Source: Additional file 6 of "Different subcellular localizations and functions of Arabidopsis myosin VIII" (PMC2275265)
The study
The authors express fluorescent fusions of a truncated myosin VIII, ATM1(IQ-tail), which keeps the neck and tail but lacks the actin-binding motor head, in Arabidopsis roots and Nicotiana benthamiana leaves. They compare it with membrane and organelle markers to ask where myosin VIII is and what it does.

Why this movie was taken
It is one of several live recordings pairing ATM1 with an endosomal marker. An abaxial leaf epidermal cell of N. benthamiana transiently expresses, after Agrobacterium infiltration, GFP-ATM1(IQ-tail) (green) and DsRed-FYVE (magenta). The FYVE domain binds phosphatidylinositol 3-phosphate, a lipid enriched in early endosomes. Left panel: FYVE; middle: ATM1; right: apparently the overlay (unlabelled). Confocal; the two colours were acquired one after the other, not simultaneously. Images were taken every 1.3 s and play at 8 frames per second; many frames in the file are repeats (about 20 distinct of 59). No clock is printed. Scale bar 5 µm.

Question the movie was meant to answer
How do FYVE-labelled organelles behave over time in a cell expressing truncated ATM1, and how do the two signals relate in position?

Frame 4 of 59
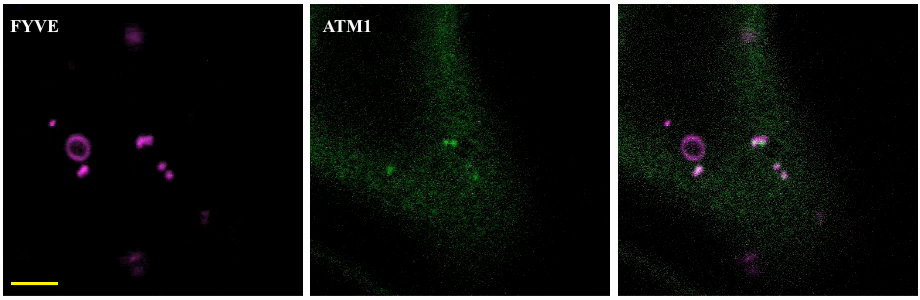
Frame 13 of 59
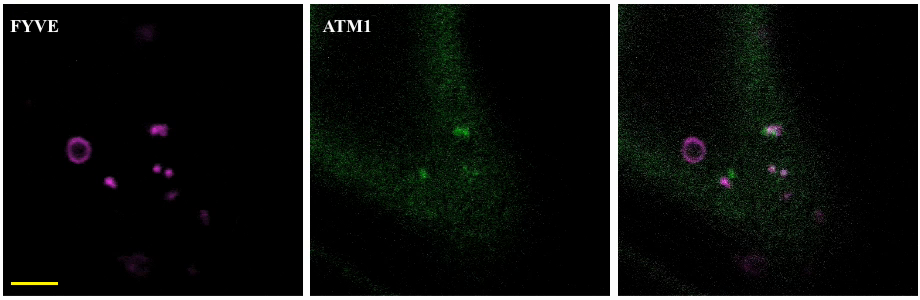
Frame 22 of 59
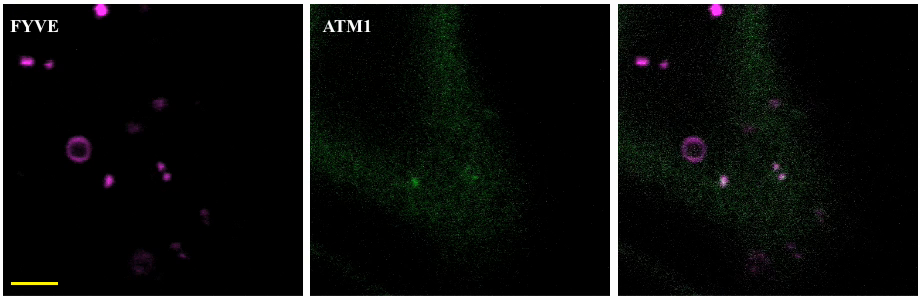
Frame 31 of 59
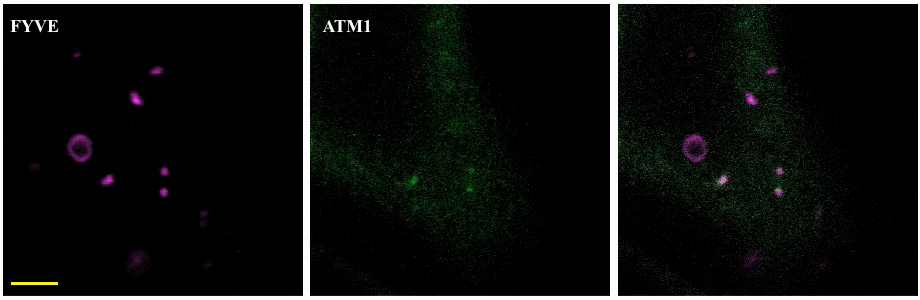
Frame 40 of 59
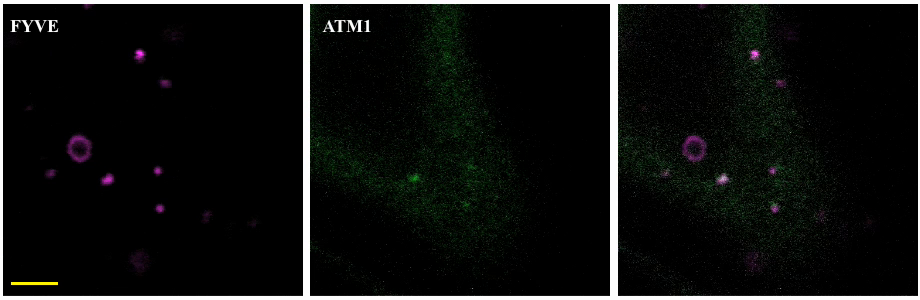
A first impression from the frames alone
One ATM1-bearing endosome appears to alternate between the same two sites for six consecutive images, then leaves. Seen: the pair is close together in distinct images 17, 22 and 28 and apart in 20, 25 and 31. The displaced position is nearly the same each time, a little under 2 µm from the resting position, while the partner stays put. The notes call this shuttling, but not that it is strictly alternating with shared endpoints, nor that it ends in net separation. In several of these images the ATM1 spot lies between the two sites or at the previous one, so the earlier channel also samples the excursion. Inference: a body repeatedly pulled out and recoiling to an elastic tether (cortex, ER, partner) until release, or opposing motors on one track. Plain streaming should not return a body to the same point. Caveat: sampling every 1.3 s could alias a faster oscillation, and other FYVE bodies pass nearby (17, 20, 28), so identity swaps are possible.

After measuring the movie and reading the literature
Paired endosomes part, rejoin, then settle further apart
In one leaf cell of a tobacco relative, one of two neighbouring endosomes darts about 2 micrometres away, returns twice to within about half a micrometre of its starting place, and then settles about 4 micrometres from its partner, which resembles the published "dancing-endosomes".

What cannot be settled comes first. The movie holds one body with two returns, in one cell, imaged every 1.3 s, with no marker for actin, ER or force, no inhibitor and no movie of FYVE without the myosin fragment. Cause and any role for ATM1 are therefore untested.

What is seen is this. Two small endosomes positive for FYVE and truncated myosin VIII sit about 1.3 µm apart for the first six images. One then darts out about 2 µm, comes back, goes out, comes back, and goes out a third time. It lingers, then moves to about 4 µm from its partner and stays for the last seven images. Displacements in images 17 to 38 are 0.29, 2.33, 0.37, 1.74, 0.34, 2.06, 1.63 and 3.35 µm, against a fit error near 0.01 µm, while a stationary ring moves about 0.1 µm. Only one of four ATM1-bearing bodies in view behaves so.

It is probably one body. Its ATM1 score exceeds its partner's in 18 of 20 images, and its FYVE amplitude in 17 of 20. Green is evidently scanned first, so it catches the spot in transit in images 20 and 28; the paper's legend itself attributes colour separation to laser switching. Against this, the body is about 10% brighter when far than near, so a swap is not fully excluded.

Two parts of the first reading fail. The far endpoints differ by 0.36 to 0.61 µm, so only the resting place is revisited closely. The partner also shifts, by about half a micrometre in the three excursions compared. Strict alternation was noticed after the fact, and a period of two images is what undersampled irregular darting can give.

By inference, two-way, start-stop actomyosin movement within a loose pair needs least added. The parked body in the same field hops between stations too. A tether remains possible: the partner's shift, the reproducible rest site and the fast first return favour it, while the slower second return and the lingering in image 35 do not. Late co-drift of the pair (p=0.007) hints at a shared substrate, but it is the best of three tests.

Other movies neither repeat nor exclude it. None has comparable double-labelled bodies, and a return detector missed one of the two known returns.

The source paper's text and Figure 5 report that some double-labelled bodies move, but not this behaviour. The nearest paper opened describes root-hair 'dancing-endosomes', FYVE pairs that move forth and back, hold changing distances and part. What is left is a single leaf-cell example of that kind, with one member returning to rest.

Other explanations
1. Elastic tether (partner, ER or cortex) recoiling until release, about 20%. For: repeatable rest site; partner shift in 3 of 3 excursions; final separation; the single fastest step (3.0 µm/s) is the first return. Against: the second return is slow (0.9 then 1.4 µm/s) compared with outward steps of 2.2-2.4 µm/s; image 35 lingers far out. Untested: recoil kinetics at 1.3 s sampling.

2. Both bodies riding a deforming strand or ER tubule, about 12%. For: co-drift in the last 7 images (p=0.007, x correlation 0.89). Against: near and far sets show none (p=0.36, 0.12); the p=0.007 is the best of three groups, from consecutive slow-drifting images, so it is optimistic; no strand is visible.

3. Identity swap between the two members or with passing bodies, about 7%. For: mover about 10% brighter when far, partner dimmer; other bodies pass in 17, 20, 28. Against: stronger ATM1 score throughout 17-56; green catches a spot in transit in 20 and 28; passers differ in shape or brightness.

4. Acquisition artefact, about 1%. Against: ring fixed, repeats excluded, other bodies do not alternate. Green/red offset is the documented laser-switch delay.

Aliasing modifies any of these: the two-image period may come from sampling.

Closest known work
Nearest: PMC4731515 (opened at passages; figure and movies not viewed). In Arabidopsis root hairs, two GFP-2xFYVE late endosomes approach, move together 'forth and back' for almost 1 min, hold <1 µm and then about 1.5 µm, do not fuse, and separate quickly: 'dancing-endosomes'. Same: FYVE pair, changing distance, final separation. Differs, and what is left as new: a leaf cell, truncated ATM1 on both bodies, one member doing most of the moving and returning twice to a rest site (one event).

PMC13680970 (opened at passages): N. benthamiana leaf organelles alternate linear runs with wiggling pauses; other organelles, no return analysis in the passages read.
PMC4860783 (opened at passages): plant endosome-ER association; tethers speculated.
PMC3953408 (opened at passages): mitochondrial turnaround on actin bundles in root hairs.
PMC5853478 (keyword passages only): ER-Golgi tethering; no matching return in the passages read.
PMC4809892: not opened.
PMC2275265: source paper, opened.

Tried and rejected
Rejected: 'same two sites' for the far position (0.36-0.61 µm apart). Rejected: 'partner stays put'. Rejected: a fixed far site in the partner's frame; images 20 and 25 coincide to 0.07 µm but the four-image permutation gives p=0.12. Corrected from my first draft: the mover is brighter in FYVE in 17 of 20 images, not in every image from 20 to 56 (image 40 is an exception). Faulty attempts not used: the crash in a check and the border hits in a check's detector. A check opened a wrong paper and is ignored. Separation levels are descriptive, not quantised states.

